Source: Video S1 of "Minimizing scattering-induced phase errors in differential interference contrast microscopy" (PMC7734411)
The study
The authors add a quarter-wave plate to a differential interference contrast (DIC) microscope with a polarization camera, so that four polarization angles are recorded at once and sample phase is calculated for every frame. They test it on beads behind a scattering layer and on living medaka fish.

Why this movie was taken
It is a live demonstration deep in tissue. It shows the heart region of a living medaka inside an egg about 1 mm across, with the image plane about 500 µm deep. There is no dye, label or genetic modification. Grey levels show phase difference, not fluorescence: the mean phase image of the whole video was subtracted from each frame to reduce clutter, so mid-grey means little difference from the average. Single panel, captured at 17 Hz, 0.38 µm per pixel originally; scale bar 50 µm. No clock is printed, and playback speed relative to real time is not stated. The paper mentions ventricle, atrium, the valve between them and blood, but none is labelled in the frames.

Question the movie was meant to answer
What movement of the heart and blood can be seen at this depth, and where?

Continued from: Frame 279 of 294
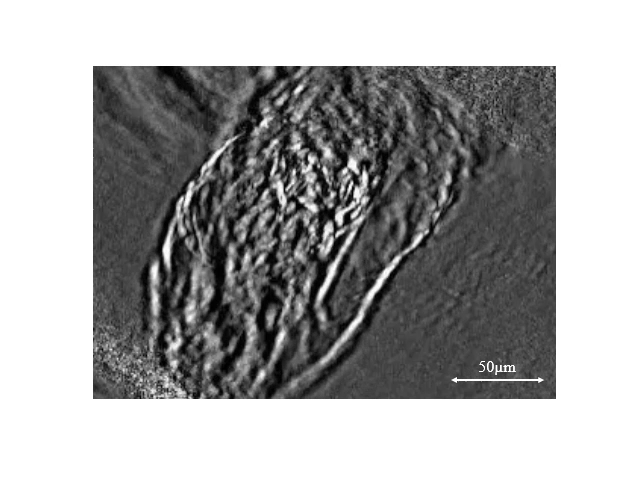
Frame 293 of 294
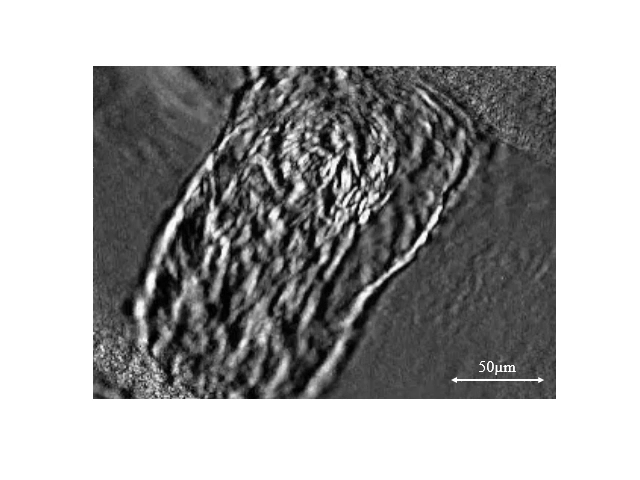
The heart finishes its rest and, as the movie ends, is probably beginning another atrial squeeze. For about 0.3 s red-cell-like grains sharpen and crowd the ventricle, still drifting in from the atrium but slowing to about 0.06 mm/s at the junction, while the ventricular flank stretches gradually; this is consistent with passive filling. Then, within about 0.15 s, flow through the junction speeds up again, the ventricle's far margin bulges, grains swirl into arcs, and long streaks align from the atrium toward them. The hooked band edge and opposite nested lines give way together, again suggesting slack junction tissue straightening as blood is pushed through.

The visible atrial end has not clearly narrowed: over the rest its flank opposite the band moves about 5 µm outward, while the band-side flank moves a similar distance inward. Contraction may therefore start nearer the venous end, outside the field, driving blood ahead of it, though sideways heart movement could look similar.

Onset comes about 1 s after the last ventricular contraction began, as in earlier beats, supporting a steady rhythm. The next ejection is not recorded, and leaflets remain unresolved.

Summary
The heart behaves as two muscular pumps working in sequence, probably atrium then ventricle. The file repeats camera images: its 294 frames hold 164 distinct ones, about 9.7 s at 17 Hz. In each cycle both compartments rest open to each other while red-cell-like grains flow from atrium to ventricle and crowd there (frames 1, 159, 246). The atrium then squeezes, a waist forms, and blood rounds up beyond it (frames 66, 107, 216). Some 0.1–0.2 s later the ventricle shortens, its flank becomes bumpy, the blood mass disperses and the atrium re-expands (frames 70, 113, 179, 222). Relaxation opens the waist within roughly 0.2–0.3 s.

Ventricular contractions are seen near frames 9, 70, 113, 134, 179, 222 and 262. Images are missing on both sides of frames 50 and 132; one further contraction fell in the gap before frame 50. Where recording is unbroken, contractions come every 1.35–1.5 s, about 42 per minute, and the other intervals fit this once the gaps are filled. The rhythm is therefore regular. The movie ends as another atrial squeeze probably begins. The chamber names rest on contraction order and flow direction and remain inferred.

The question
The movie answers much of this. Wall motion is clear: both flanks of each compartment move, the waist forms and opens, and the junction shifts toward the ventricle (rest in frames 1 and 246; contraction in 70, 179 and 263). During rest the ventricular flank away from the pale band stretches outward by about 15 µm.

Blood movement is measurable during rest. The grain pattern shifts from atrium to ventricle while walls move far less: at about 0.15–0.2 mm/s in the junction early on, slowing to about 0.05 mm/s, and at 0.02–0.05 mm/s in the ventricle. It speeds up again as the atrial squeeze begins (frames 163–168, 250, 293). These are motions of the pattern in one plane, not of single cells. During the full squeeze and ejection, blood changes too fast for 60 ms images, so peak speed and backflow stay unresolved, and the outlet is not seen.

Valve leaflets are not identified. The strand at frame 134 is more likely overlapping ventricular base.

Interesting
1. The heart beats slowly but regularly, at about 42 per minute. Medaka embryos averaged 78 per minute when circulation begins, at 26–28 °C (PMC11346936). In another study they beat 24 at stage 24 and 116 at stage 34 at 26 °C, and about 70 at stage 34 at 15 °C (PMC3936829). Early stage, cooling or anaesthesia could each explain 42. The rate is fairly certain if 17 Hz is right; its cause is unknown. Recording staged embryos at controlled temperature would test this.

2. The junction moves about 30 µm toward the ventricle as the atrium unfolds (frames 259–264). Ventricular shortening may stretch the atrium and assist its filling. The movement is fairly certain, its role less so. Fast volumetric imaging while ventricular contraction alone is blocked would test whether atrial filling falls.

3. A pale band during rest becomes a rounded pocket during contraction (frames 246, 134). It could be cushion tissue, jelly-lined wall or chamber overlap. The recurrence is clear, but its identity is not. Medaka atrioventricular canals of 8–13 days were described as valveless cushion regions with brief backflow late in ventricular filling (PMC11346936), so missing leaflets need not be an imaging failure. Optical sectioning with endocardial and myocardial reporters would distinguish the possibilities.

